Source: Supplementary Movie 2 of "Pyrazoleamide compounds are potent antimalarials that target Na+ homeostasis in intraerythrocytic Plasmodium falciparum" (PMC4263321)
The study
The authors examine pyrazoleamides, a new chemical class of compounds tested against the human malaria parasite Plasmodium falciparum, using growth assays, infected mice, resistant parasite lines, ion measurements and live imaging.

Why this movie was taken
It follows parasites inside human red blood cells during continuous exposure to 10 nM of the pyrazoleamide PA21A050, starting from the ring stage; a companion movie shows untreated parasites. The line is 3D7, synchronised, with the red cells attached to a concanavalin A-coated glass-bottom dish at 37 °C in controlled gas. Single panel, phase contrast, 100x objective, no fluorescent marker. One image every 30 min for 45 h; the printed clock runs from 0 to 2700 min. No scale bar; the authors take a red cell as about 8 µm across. The caption points to two parasites, at the 4 o'clock and 11 o'clock positions.

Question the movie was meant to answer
What happens to the development and appearance of parasites inside red cells over time in the presence of the compound?

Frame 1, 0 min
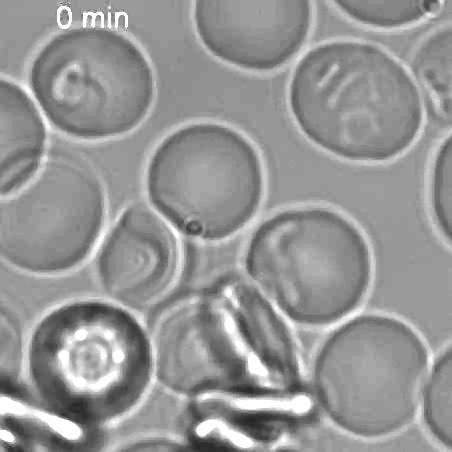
Each infected red cell here is a nested system: a young *Plasmodium falciparum* lies inside a vacuole, within a host cell that has no nucleus and is packed with haemoglobin. Normally, over about 48 h, a ring grows into a trophozoite that digests haemoglobin, crystallises the released haem as haemozoin, divides its nuclei as a schizont and bursts out as merozoites. As it matures, it makes the host membrane leakier, so sodium enters the red cell and the parasite must pump it out to keep its own cytosol low in sodium. Other work links pyrazoleamides to failure of this export through the P-type ATPase PfATP4. The movie asks whether parasites under constant 10 nM PA21A050 can still grow, or whether they swell or stall.

At time zero the parasites look early. The 11 o'clock host carries a small, looped body with a darker spot, occupying a minor part of an otherwise smooth cell, as expected of a ring. The 4 o'clock parasite is probably the faint, curved structure along one side of its host, though membrane folding could look similar. Neither shows an obvious mass of haemozoin or daughter merozoites, and both hosts keep intact, rounded outlines. No drug effect can be judged yet.

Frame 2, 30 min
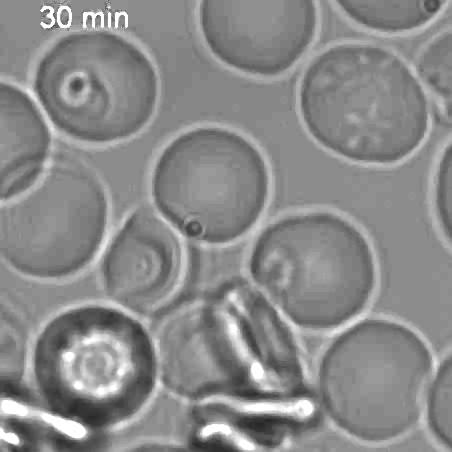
Both indicated parasites change shape within their hosts, which fits the amoeboid flexibility known for untreated ring stages, where a thin, deformable body switches between spread and compact forms. The 11 o'clock parasite goes from an irregular loop to a rounder ring around a sharper dark centre, though a small focus change could sharpen that centre. The 4 o'clock parasite draws in from a long band along the host's edge to a compact, lobed body. Such remodelling favours a live parasite over the fixed membrane fold I allowed for earlier. Probably its cytoskeleton and membrane drive this, since 30 min is too short for much growth.

The upper-right host exchanges bright bars and a loop for scattered flecks; a mobile parasite or shifting membrane could explain this, and one frame cannot decide. Neither indicated parasite clearly swells, and their hosts keep their size and outline, so there is no visible sign yet of sodium and water overload. Remodelling continues despite the compound.

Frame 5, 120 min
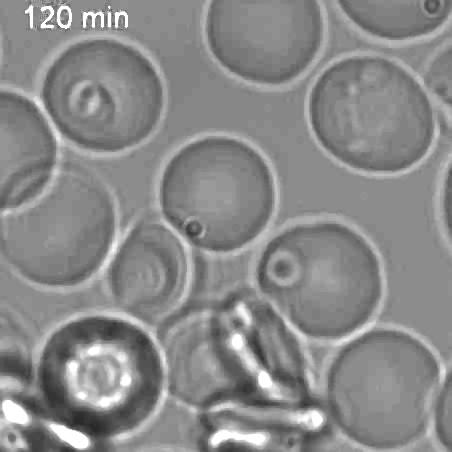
The young parasites are still remodelling their bodies two hours into exposure. The 4 o'clock parasite gathers from its lobed form into a smooth, round ring with a dark centre at the edge of its host. The 11 o'clock parasite does the reverse, holding its ring-and-dark-centre form for most of the interval, then becoming an oval with a bright interior. Because the two change in opposite directions, a shared focus shift is unlikely to explain both, and early swelling is not needed to explain the rounding.

The upper-right host briefly resolves its flecks into two or three small rings before they become irregular again, so it holds mobile ring-stage material rather than shifting membrane. Several parasites are possible, but one may be enough: in the companion untreated movie a single ring spreads into a chain of bright flecks and draws back into one ring within 30 min.

No haemozoin mass or host swelling is evident. In other work, the host's new permeability pathways appear some 12–16 h after invasion (PMC3574224), so sodium entry is probably still low. If PfATP4 is already blocked, these rings may face little load yet.

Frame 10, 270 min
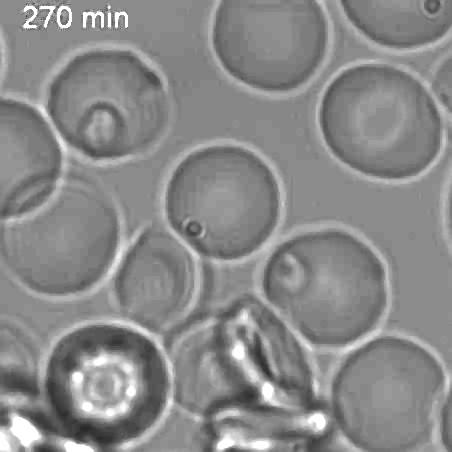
The ring-stage parasites stay dynamic after four and a half hours of compound. The 4 o'clock parasite keeps its ring until 210 min, fades to a barely visible trace at 240 min, then returns as an irregular loop at 270 min. That recovery argues against death and fits reversible thinning, though tilt or focus may contribute.

The 11 o'clock parasite shifts from near its host's middle toward the edge and becomes a dark-rimmed, domed body with a bright interior. Its interior appearance still fluctuates, so neither steady growth nor swelling is established.

The 11 o'clock host loses its smooth outline, with flattened sides from about 210 min and a dark spot at the rim by 240 min that persists. Nearby apparently uninfected cells stay round, so parasite remodelling of the host membrane skeleton is possible, but uneven adhesion could also do this.

The upper-right host loses its flecks, the last of them near its edge at about 210 min, leaving a central ring that may be its own dimple. Whether any parasite remains there is now uncertain.

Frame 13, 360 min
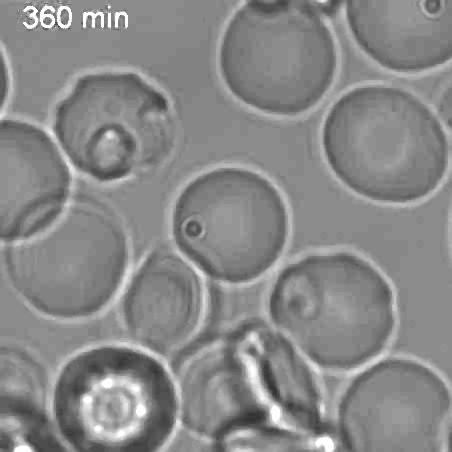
The two parasites keep remodelling after six hours of compound, and their hosts now differ more from their neighbours. The 11 o'clock parasite's open dome closes into a dark-rimmed, rounded body with a bright interior, without a clear gain in size. Its host, only slightly angular through 330 min, becomes distinctly scalloped by 360 min, with a notch beside the dark spot at its rim. Simple water overload would tend to smooth and round the host, so scalloping argues against that; local membrane-skeleton change, water loss or uneven adhesion could explain it.

The 4 o'clock parasite fades at 300 min, returns as an oval ring with a dark centre at 330 min, then becomes irregular. It still cycles between shapes, so it is probably alive, and swelling remains unproven. Its host is mildly angular.

The small dark ring over the central cell is not a parasite: it stays fixed while every cell shifts, as an optical speck would.

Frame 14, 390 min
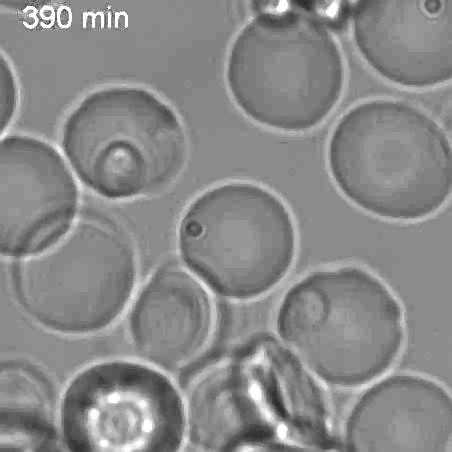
The 11 o'clock host recovers from its scalloping within 30 min: its outline is nearly smooth again, and the rim notch and dark spot have faded to a faint shadow. Such quick reversal weakens my suggestion of a lasting membrane-skeleton change and favours a temporary one, perhaps shifting adhesion, a brief change in cell water or the parasite pushing on the membrane. The host's diameter is about the same, so the smoothing is not evidence of swelling. Its parasite keeps a dark-rimmed, rounded body with a bright interior and shows no clear gain in size.

The 4 o'clock parasite again moves from an irregular form to a smoother oval, now without an obvious dark centre, probably through continued remodelling or rotation. Its host shows small bumps along the edge away from the parasite, so host deformation is not confined to the membrane nearest it. Neither parasite shows a haemozoin mass, and early development remains hard to separate from stalling.

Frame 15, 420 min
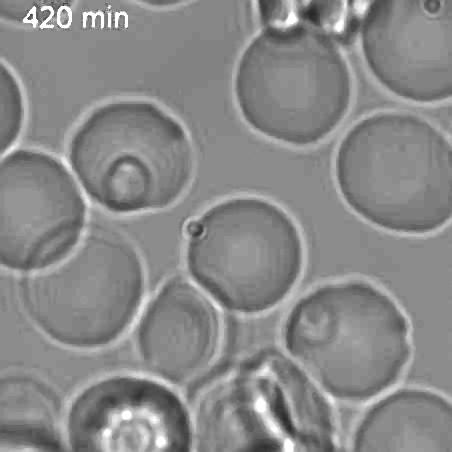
Both parasites stay small and retain their positions within their hosts after seven hours of compound. The 4 o'clock parasite again opens from a smooth oval into an irregular body with a curved bright interior and a less complete rim. Continued amoeboid remodelling is the likely cause, although rotation could contribute. The 11 o'clock parasite keeps its dark-rimmed dome, and its bright interior looks a little broader but its overall size does not, so neither growth nor vacuole swelling is established.

The 11 o'clock host flattens slightly along its far side, and a dark spot is again clear there. This recurrence qualifies my last note: the scalloping was reversible, but this part of the membrane may be persistently altered or held by adhesion. The 4 o'clock host also keeps its bumps on the edge away from its parasite, now with a small notch. Nearby, apparently uninfected cells are mostly smooth, with flattening where they touch, so an infection-related effect is plausible. Neither host shows the rounding expected from water overload, and no haemozoin mass is evident.

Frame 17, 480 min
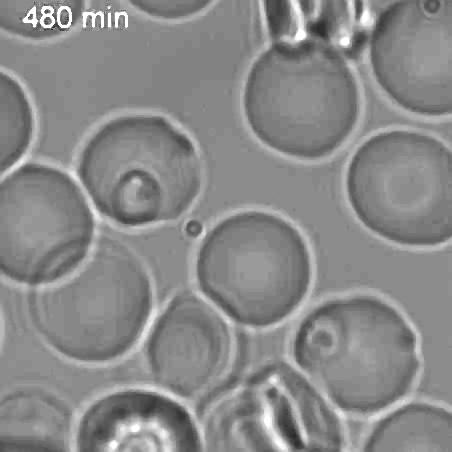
The 4 o'clock parasite is still reshaping itself eight hours into exposure. It closes from its open, irregular form into a compact ring with a dark centre by 450 min and largely keeps that form at 480 min. In phase contrast, parasite cytoplasm should look paler than the haemoglobin-dense host around it, so the dark centre may be host cytosol held in a cup-shaped parasite; a dense parasite structure is also possible.

The 11 o'clock parasite changes later. Its interior stays broadly bright at 450 min, then narrows to a bright crescent beside a darker patch, inside a dark outline of about the same size. Cytoplasm or an organelle has probably shifted, or the body has tilted. One frame cannot identify this patch as early haemozoin.

Both hosts keep their local deformities, with a dark, flattened shoulder on one and a notch with bumps on the other. This persistence favours membrane alteration or adhesion over brief water shifts. Neither parasite swelling nor clear growth is visible.

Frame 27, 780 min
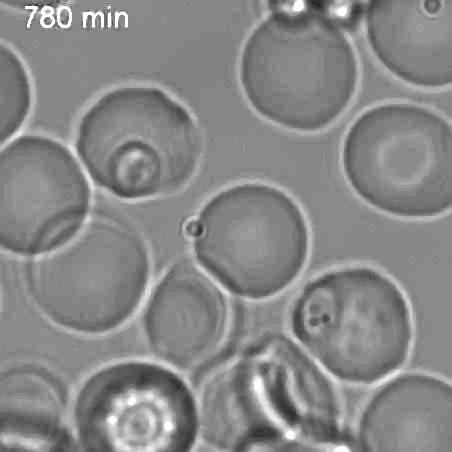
The 4 o'clock parasite is probably moving from late ring toward early trophozoite despite the compound. It still cycles through ring-like forms until about 690 min, then its interior breaks up, and by 780 min it is a longer oval holding several discrete dark granules. These sharpen in place over two frames, so they could be early haemozoin, which would mean haemoglobin digestion has begun; haemoglobin-filled vesicles would look similar without polarised light. The 11 o'clock parasite gains darker internal patches beside its bright crescent, but its outline hardly widens.

The 4 o'clock host becomes more scalloped through 570 min, then smooths from 630 min until it is round, while pale and dark mottling appears across its interior. This weakens my last note's case for lasting membrane alteration there. Its diameter has not grown, so rounding alone does not show water overload. The mottling may be membrane relief seen face-on or parasite-made host structures. The 11 o'clock host keeps a fainter shoulder.

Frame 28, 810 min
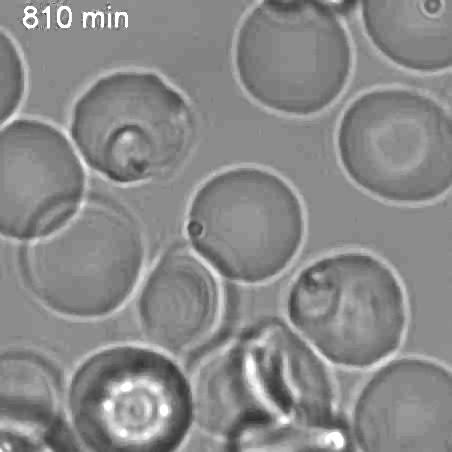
The 4 o'clock parasite is rearranging its interior. The separate granules near its middle at 780 min give way to a less distinct dark cluster at the end nearest the host's rim, leaving a broad, pale, rounded body behind. If these are early haemozoin or haemoglobin-filled vesicles, they may be gathering as the digestive vacuole forms, as happens in untreated trophozoites, but rotation of the parasite would also move and blur them. The body looks slightly wider, which could be growth, flattening or the first swelling; one frame cannot separate these.

The 11 o'clock parasite also changes polarity: its bright interior now faces the host's centre, while dark material forms a knot at the opposite end, beside the rim, where its outline becomes less complete. Its size is little changed.

Its host becomes scalloped again without enlarging, so this deformation recurs and still argues against simple water overload. The 4 o'clock host stays nearly round and mottled, its pattern shifting rather than staying fixed, which suggests mobile structures or changing membrane relief.

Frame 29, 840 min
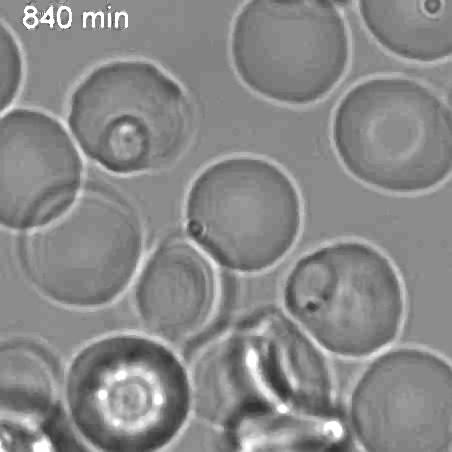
The 4 o'clock parasite appears to turn over or redistribute its contents within 30 min. Its dark cluster was at one end of the body at 810 min and now lies at the opposite end as one compact, very dark granule with a fainter companion, while the pale rounded part takes the vacated end. Whole-body rotation is the simplest explanation, because both parts swap places without a clear change in overall size; granule movement inside a reshaping parasite is also possible. The granule's compactness modestly strengthens the case for early haemozoin. The lack of further widening gives no support to the growth or swelling I raised last time.

The 11 o'clock parasite closes its incomplete outline into a rounder body, with a small dark spot in its bright interior and no knot beside the rim. It is still remodelling, without evident enlargement. Its host keeps the dark shoulder and angular outline, whereas the 4 o'clock host remains smooth and mottled. Neither host enlarges.

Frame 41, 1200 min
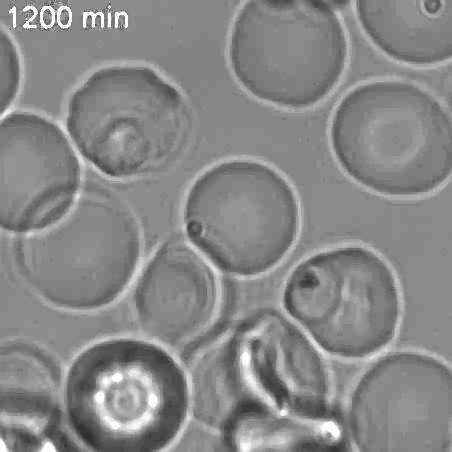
The 4 o'clock parasite is behaving like a live, growing early trophozoite. Its dark material persists for six hours, stays mobile and becomes a larger cluster: one compact granule dominates through 960 min, two lie side by side at 990 min, they blur and regroup through 1140 min, and by 1170–1200 min a broad clump sits at the opposite end. This strengthens the case for haemozoin in a digestive vacuole, and so for continued haemoglobin digestion under the compound; the last move is probably rotation or vacuole repositioning. Untreated pigmented parasites in the companion movie also move and split their pigment, so mobility itself is normal. The pale body's inner edge advances steadily into the host, widening it from about 2.8 to 3.4 µm. Such a slow, even advance fits growth better than abrupt swelling.

The 11 o'clock parasite lags: its bright interior keeps shifting, and dark spots come and go without a lasting clump. Slower development or focus could explain this. Its host is scalloped again, which argues against a cell tense with water. The 4 o'clock host narrows slightly; since a disc-shaped cell taking up water can round without widening, its diameter alone cannot exclude overload there.

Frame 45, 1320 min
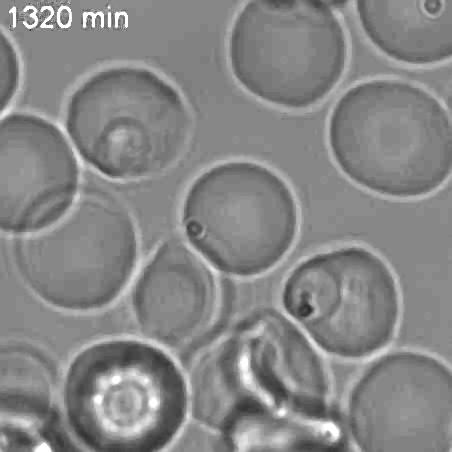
The 4 o'clock parasite keeps its pigment mobile but increasingly gathered, as expected of a trophozoite whose haemozoin is collecting in one digestive vacuole. Its clump loosens and shifts sideways at 1230 min, crosses to the opposite end as a compact dark mass by 1260 min, and stays there for the next hour with a small tail by 1320 min. The rounded body keeps nearly the same outline during the move, so vacuole movement or whole-parasite rotation could each explain it. Its size barely changes, giving no evidence of swelling and little of further growth.

The 11 o'clock parasite shows a distinct dark spot beside its bright interior at 1260 min, but this becomes less distinct at 1290 min and is lost by 1320 min, as a small granule or vesicle moving out of focus would be. Stable pigment therefore remains unproven, and this parasite still lags. Its rim is clear again, so the earlier fading was not lasting thinning. Its host smooths once more, so the deformation is still reversible; smoothing alone does not reveal the cell's water content.

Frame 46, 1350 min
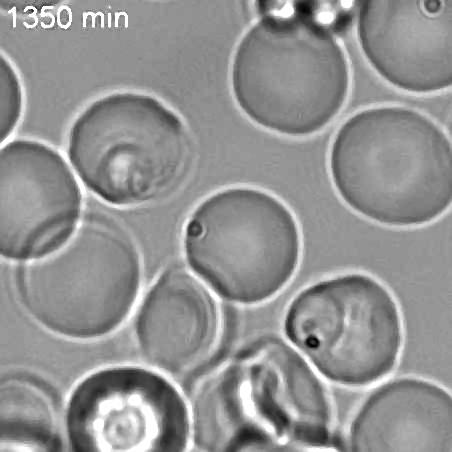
The 4 o'clock parasite is probably packing its pigment into a tighter mass, as untreated trophozoites do when haemozoin crystals collect in one digestive vacuole. The dark clump with its small tail becomes one round, very dark granule, shifted slightly along the edge of the pale body, with a faint ring-shaped structure now separate beside it. That ring could be a vesicle or part of the vacuole. Sharper focus across the field probably exaggerates the compaction, and rotation could stack the crystals end-on. The parasite's outline is no wider, so there is still no sign of swelling, and growth remains slow.

The 11 o'clock parasite regains dark material as a small knot beside its bright interior. This material keeps coming and going, so it still does not establish a lasting pigment store. Its host becomes slightly angular again, with a darker shoulder, so it does not look tense with water. The 4 o'clock host is unchanged over this half hour.

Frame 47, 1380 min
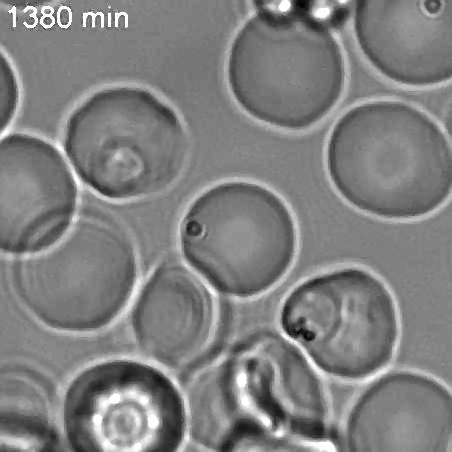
The 4 o'clock parasite's pigment was not permanently packed: the single round granule opens within 30 min into a short, irregular chain of several very dark granules along the parasite's edge, close to the host's rim. This corrects my last note and favours its alternative, that crystals were stacked end-on, although a loose cluster could also have spread out. Haemozoin crystals are known to tumble inside the digestive vacuole of living trophozoites, so mobile contents here fit a live parasite. The pale body keeps its size, and the host's edge beside the pigment becomes slightly more indented, the opposite of what water overload would produce.

The 11 o'clock parasite draws its bright interior into a compact, ring-like patch with a darker centre, and the knot beside it disappears while the dark rim weakens. Reshaping or a focus shift could explain this. It still lacks a lasting pigment store, and its angular host does not enlarge.

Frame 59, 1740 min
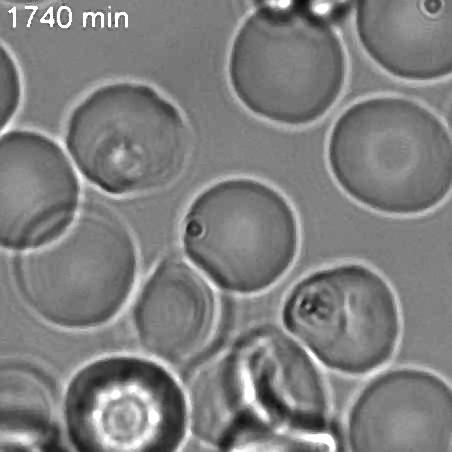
The 4 o'clock parasite keeps its haemozoin in motion but does not settle it into one stable mass. Its chain of crystals gathers near the body's middle by 1440 min, forms a dark mass beside the host's rim at 1500 min, and lies toward the host's centre at 1560 min. At 1620 min there are two well-separated dark bodies, then fainter fragments, and by 1740 min a loose cluster of small granules. Rotating one tight clump would not easily separate it this far, so the pigment is probably in a deformable vacuole or more than one compartment; focus may account for some of the fading. Such motion fits a live trophozoite, yet its body stays near 3.6 µm wide for six hours and no daughter cells appear, so slow or stalled growth is now the better reading.

The 11 o'clock parasite probably has pigment too. A dark granule is visible in each of the five frames from 1410 to 1530 min, at a different place around the bright interior each time, as one small mobile crystal cluster would be; it is less distinct afterwards. A haemoglobin-filled vesicle could look similar. This parasite remains small. Its host's scalloping returns, and neither host's outline widens.

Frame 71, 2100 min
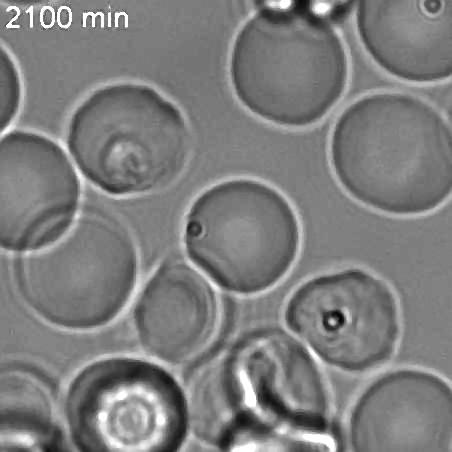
The 4 o'clock parasite is probably losing its internal organisation rather than progressing to a schizont. Its scattered haemozoin first gathers into a compact granule by 1770–1800 min, then separate dark masses appear at 1860 min, and at 1920 min a granule lies apart from a pale, ring-like vesicle. The pale body's edge can still be followed until about 2010 min and then disappears, and by 2100 min one very dark body with a bright centre dominates, nearer the host's middle. Breakdown or thinning of the cytoplasm around the pigment would explain this, though rotation or focus could also hide the outline, so death is unproven; bright-centred dark bodies also appeared earlier and may be pigment slightly out of focus. Untreated parasites are usually dividing their nuclei by this age; no daughter cells are visible here.

Its host is also changing: its free edge loses about a fifth of its contrast after 1800 min while an uninfected neighbour stays constant, its outline narrows slightly and turns angular, and its mottling fades. Early loss of haemoglobin or a change in cell thickness could do this. The 11 o'clock parasite keeps reshaping into a rounded body, still small, with no steady granule in view.

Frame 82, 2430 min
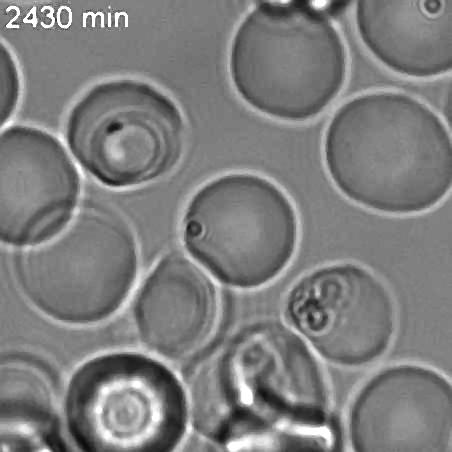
The 4 o'clock parasite probably becomes vesiculated instead of forming an orderly schizont. Its dominant dark body is gone by 2160 min, replaced by a granular cluster that lengthens by 2280 min and then gathers beside the host's rim, ending as uneven, dark-edged vesicles with scattered pigment. A normal schizont usually surrounds one central pigment mass with similar-sized daughters. In other work, 2 h of the same compound at 10 nM drove trophozoites into a disorderly, premature version of schizogony (PMC4881962), so abnormal division is possible here but unproven. Its host loses its remaining mottling, and its free edge fades by roughly another third while an uninfected neighbour does not change, so haemoglobin is probably leaking out slowly.

The 11 o'clock parasite begins to enlarge. Its boundary pushes into the host from about 2200 min, and by 2430 min a rounded body with nested outlines is about 3.7 µm across, against some 2.8 µm for most of the movie. A dark granule at 2220 min, unclear at 2310 min, is then present in every frame from 2340 min, circling the bright interior, which makes haemozoin likely. Growth is possible, but so rapid a change after a day of near-constant size fits swelling of the parasite or its vacuole better, as failed sodium export would produce. Its host narrows rather than widens, as a disc rounding up would.

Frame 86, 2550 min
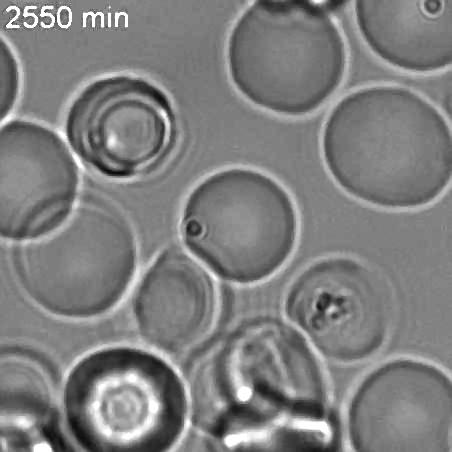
The 11 o'clock parasite is probably swelling inside a host that is rounding up. It becomes a smooth sphere-like body with a strong rim, reaching about 4.1 µm, and its pale core fills much of the host. Its dark granule stays beside the bright interior until 2490 min, then fades to a faint trace. The host's outline narrows to roughly nine tenths of its earlier width while its edge contrast climbs steeply, as expected when a flat disc becomes thicker and more spherical. A disc can take up water this way without widening, so osmotic overload of parasite and host together is a good explanation, consistent with the swelling of parasites and infected cells reported for PfATP4 inhibitors (PMC9747762). Focus may exaggerate the nested rings, and phase contrast cannot measure volume.

The 4 o'clock parasite is still losing order rather than forming daughters. Its haemozoin tightens beside the host's rim at 2460 min, spreads among vesicles, then becomes a loose cluster of dark granules near the host's middle by 2550 min, with no clear parasite outline around it. An abnormal schizont or a collapsing parasite would both fit. Its host has lost most of its edge contrast by 2520 min, probably through haemoglobin loss, though part of the edge may also be lifting; the cell has not burst.

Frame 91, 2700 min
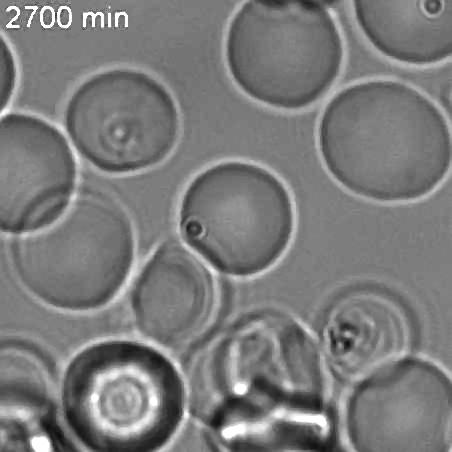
The 11 o'clock parasite abruptly loses its rounded form, probably because a swollen parasite or vacuole ruptures or collapses. Between 2550 and 2580 min its strong-rimmed body gives way to a small, irregular cluster, which then dwindles to a bright-centred remnant through 2700 min, with no clear granule left. Neighbouring cells stay unchanged, so focus alone is unlikely, and real growth would not vanish in 30 min. The host becomes smoother but only a few per cent wider, and its edge contrast falls below its level before the swelling, while an uninfected neighbour is constant. It has therefore thinned, perhaps with partial loss of haemoglobin, but it is not an empty ghost.

The 4 o'clock parasite's haemozoin compacts near its host's edge at 2610 min, then scatters and regathers. The host's already faint interior now nearly matches the medium, and the cell shifts against a neighbour by 2700 min, suggesting that haemoglobin loss is almost complete and adhesion is weakened. Lifting from the dish could explain its fringes and some of the fading.

By 45 h neither parasite shows orderly daughters or merozoite release. Failed sodium export could account for the late swelling and collapse, but phase contrast cannot show ions.

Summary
A *Plasmodium falciparum* parasite normally grows inside its red cell by digesting haemoglobin, storing the haem as haemozoin and dividing into merozoites, while pumping out the sodium that its leaky host lets in. Other work links pyrazoleamides to failure of that pump, PfATP4.

Under 10 nM PA21A050, both indicated ring-stage parasites stayed alive and mobile at first, switching between loops, ovals and compact rings through about 690 min. The 4 o'clock parasite then gained dark granules (780–840 min), probably haemozoin, and widened from about 2.8 to 3.6 µm by 1380 min before growth nearly stopped. Its outline disappeared after about 2010 min and it became vesiculated, while its host slowly lost contrast from about 1800 min and was very pale by 2520 min. The 11 o'clock parasite stayed near 2.8 µm, with a mobile dark granule at 1410–1530 and 2340–2490 min. From about 2200 min it swelled to about 4.1 µm as its host rounded up, then collapsed between 2550 and 2580 min to a small remnant. Neither parasite visibly formed orderly daughters or released merozoites, while nearby apparently uninfected cells changed little.

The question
The movie answers the question in outline. Under the compound, rings kept remodelling, one parasite clearly grew and both probably made haemozoin, but neither completed development: one became disordered inside a fading host (2010–2700 min), and the other swelled and collapsed (2200–2580 min). The compound therefore did not halt these rings at once, and the damage came late. That timing fits reports that the compound acts on trophozoites but not on rings, whose hosts are still low in sodium (PMC4881962).

The companion untreated movie gives a guide. Its ring also stayed small for about 24 h, so the 11 o'clock parasite's early slowness is not clearly a drug effect. Its pigmented parasite gathered one large pigment mass and burst 1290 min after starting with two granules; the 4 o'clock parasite, with two granules at 990 min, had released nothing 1710 min later. This makes failure of the late stages the best-supported effect, although there are only two indicated parasites, their ages are not matched, and sodium cannot be seen.

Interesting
The 11 o'clock host scalloped and smoothed repeatedly. An untreated ring-infected cell in the companion movie does the same within 30 min, and an uninfected neighbour there stays angular, so neither the drug nor even a parasite may be needed; adhesion or cell water are good candidates. The reversals are clear, the cause is not. Membrane labelling with three-dimensional imaging of infected and uninfected cells, with and without drug, would test this.

The 4 o'clock host faded over many hours while its pigment remained, with no visible merozoite release. Haemoglobin may have leaked slowly through a damaged membrane rather than in one burst, a moderately confident reading because late lifting from the dish also changes contrast. Absorption imaging at haemoglobin's Soret band, with a dye that enters only leaky cells, would separate these.

Two neighbouring parasites at one dose met different ends: one larger and richly pigmented became vesiculated without visible ballooning, the other, small and with little pigment, swelled and then collapsed within one frame. Stage at the time sodium load rose, host quality or drug sensitivity could explain this. The difference is clear, its cause unknown. Polarised light for haemozoin, a sodium dye and volume imaging in many parasites of tightly matched age would show whether stage sets the response.

